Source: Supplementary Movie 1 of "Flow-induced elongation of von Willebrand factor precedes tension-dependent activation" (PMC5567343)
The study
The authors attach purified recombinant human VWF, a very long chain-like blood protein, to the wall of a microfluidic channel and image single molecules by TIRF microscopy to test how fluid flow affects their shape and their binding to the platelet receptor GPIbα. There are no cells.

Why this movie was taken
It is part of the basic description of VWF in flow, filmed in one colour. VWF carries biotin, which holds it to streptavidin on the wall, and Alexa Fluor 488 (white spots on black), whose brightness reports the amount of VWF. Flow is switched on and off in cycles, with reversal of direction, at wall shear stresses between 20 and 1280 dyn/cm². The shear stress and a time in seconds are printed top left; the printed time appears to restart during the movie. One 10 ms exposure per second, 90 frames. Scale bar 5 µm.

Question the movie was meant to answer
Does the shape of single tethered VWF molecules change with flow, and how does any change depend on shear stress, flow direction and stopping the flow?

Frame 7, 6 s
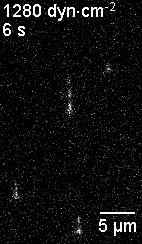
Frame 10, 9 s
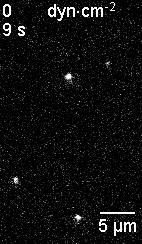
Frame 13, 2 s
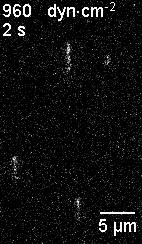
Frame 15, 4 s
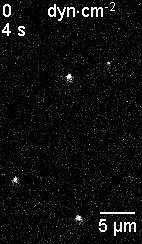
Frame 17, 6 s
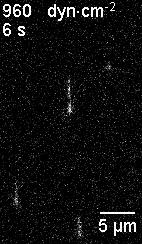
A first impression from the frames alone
Chains occasionally enter a shortened stretched state that lasts the whole pull and is erased by a later rest. Seen: the left chain reaches only about 2.7-2.8 µm in both frames 7 and 8, against nearly 4 µm in the first pull, then opens to about 4 µm in the same direction at the lower stress of 960 (frame 17). The longest chain stays near 3.4-3.5 µm in frames 37-38 after nearly 5 µm at the same stress in frame 34. In each case the other chains are not shortened to the same degree, so a general drop in flow does not explain it. Recoil and opening finish within one second, so an ordinary fluctuation of a freely relaxing chain should not usually last through two exposures one second apart. Inference: a looped, entangled or self-associated segment, or a weak transient second contact with the wall, may survive the pull and be released on recoil. A new biotin-streptavidin bond is unlikely because it should not let go so soon. Slow cyclic motion of the free end and a missed dim end remain alternatives.

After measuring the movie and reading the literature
One chain opens less fully in one pull
In 1 of 36 measured pulls, one clotting-protein chain opened almost a micrometre less than in weaker pulls the same way, with its full brightness still present; the second reported example lies on that molecule's normal curve, and two snapshots per pull cannot show whether this was a distinct trapped state.

The tests that would settle this, repeated pulls at one stress and direction with fast imaging, are not in the data. What follows is one event in 36 measured pulls of three chains.

Von Willebrand factor (VWF) is a long chain, balled up at rest and drawn out by flow. The first reader thought two chains entered a shortened state for a whole pull and were freed by a later rest. One of the two examples holds as a measurement.

The left chain is truly short in the second 1280 pull. Its end lies at 2.7 µm in both exposures, against 3.6-3.7 µm at 960 and 3.4-3.6 µm at 640 in the same direction. Light further out is at blank level while the chain's total light is kept. The longest chain is fully drawn out in the same frames. So the chain was whole, flow was on, and its material was packed more tightly.

The longest chain at 320 is no outlier. Within its own flow direction that pull sits on a smooth rise, 5-9% below a log-stress line. The odd pull is the opposite one, which was long.

Is the left chain's pull more than ordinary spread? Extension varies by about 9% within and between pulls, and the two exposures correlate weakly. With the event left out, it lies 28% low, and a normal spread would give one so low in 36 pulls with P = 0.03, or 0.06 two-sided. That speaks mildly against a plain tail, though the event was chosen after viewing. Four of 90 same-direction comparisons are reversed, all involving 1280, the first two pulls of the movie; two belong to the lower-middle chain, short on both sides of a rest. Release by rest is therefore not general, and an effect of early pulls cannot be separated from stress.

Movie 3 shows a chain end creeping outward for 1-1.5 s in three of nine pulls, without clear jumps, but not at 1280. Slow opening can link exposures; this support is indirect, from other salt with a binding partner.

I favour incomplete opening that varies from pull to pull (about 60%). The paper shows compact lumps surviving in extended chains and many scattered individual curves, some higher below 1280; its three-cycle average normalises each cycle to itself. Tethered DNA also fluctuates in shear. A loop or self-contact formed on collapse is possible (about 22%). Its cause, lifetime and release are untested.

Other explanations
(1) Loop, entanglement or self-association formed in the rest and lost in a later one: about 22%. For: flux kept; short in both exposures; normal at 960 in the same direction; P = 0.03 against an ordinary tail. Against: 1 of 36 pulls; no release seen; no length classes; the lower-middle chain was short on both sides of a rest, so 'erased by rest' is not general.
(2) Weak second wall contact: about 8%. For: affects one chain. Against: free streptavidin was blocked with biotin; the stasis position is steady. Not directly tested.
(3) Cyclic free-end motion as in tethered DNA: about 5%. For: known large fluctuations. Against: described at moderate flow; here the strongest flow and two equal readings.
(4) Dim end, flow drop or measurement error: about 3%. Against: checks.
(5) Directional asymmetry: rejected for the left chain (same-direction comparison); may contribute to the longest chain's unequal 320 pulls.

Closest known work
Nearest: PMC5567343 (source, opened). Same molecules; it plots the scatter, non-monotonic curves and compact segments. Left as new: only that one chain differed between pulls in one direction with its light conserved (1 of 36 pulls).
PMC12377632 (opened): tethered DNA in shear; cyclic dynamics with backfolding and looping at moderate flow, molecule-to-molecule heterogeneity. Differs: DNA, no compact segments, no repeat pulls.
PMC6403890 (opened): simulated grafted, self-cohesive VWF-like chains with fluctuating bead positions. Differs: simulation, no repeat pulls.
PMC6465312 (opened): DNA rings in extensional flow, extension fluctuations attributed to transient hooking. Differs: rings among other chains.
PMC11242059, PMC5660260: seen in search only, not opened.

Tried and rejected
A box fit with a free near end gave unreliable lengths when the tether end was dim, so far-end distance was used. A 4-segment fit with simulated noise put some ends in background (frames 27, 37, 38), so flux against blank strips decides the left-chain case. The first movie 3 end measurement crashed and was redone. My first reading, that the event is what picking the extreme would give, was weakened by the leave-one-out test and is withdrawn. Flow drop, dim end and lost fluorescence rejected for frames 7-8. The longest chain's 320 event rejected as an outlier. Discrete length classes untestable with two exposures per pull. Eight searches of open titles and abstracts found no report of pull-to-pull trapped states in VWF.

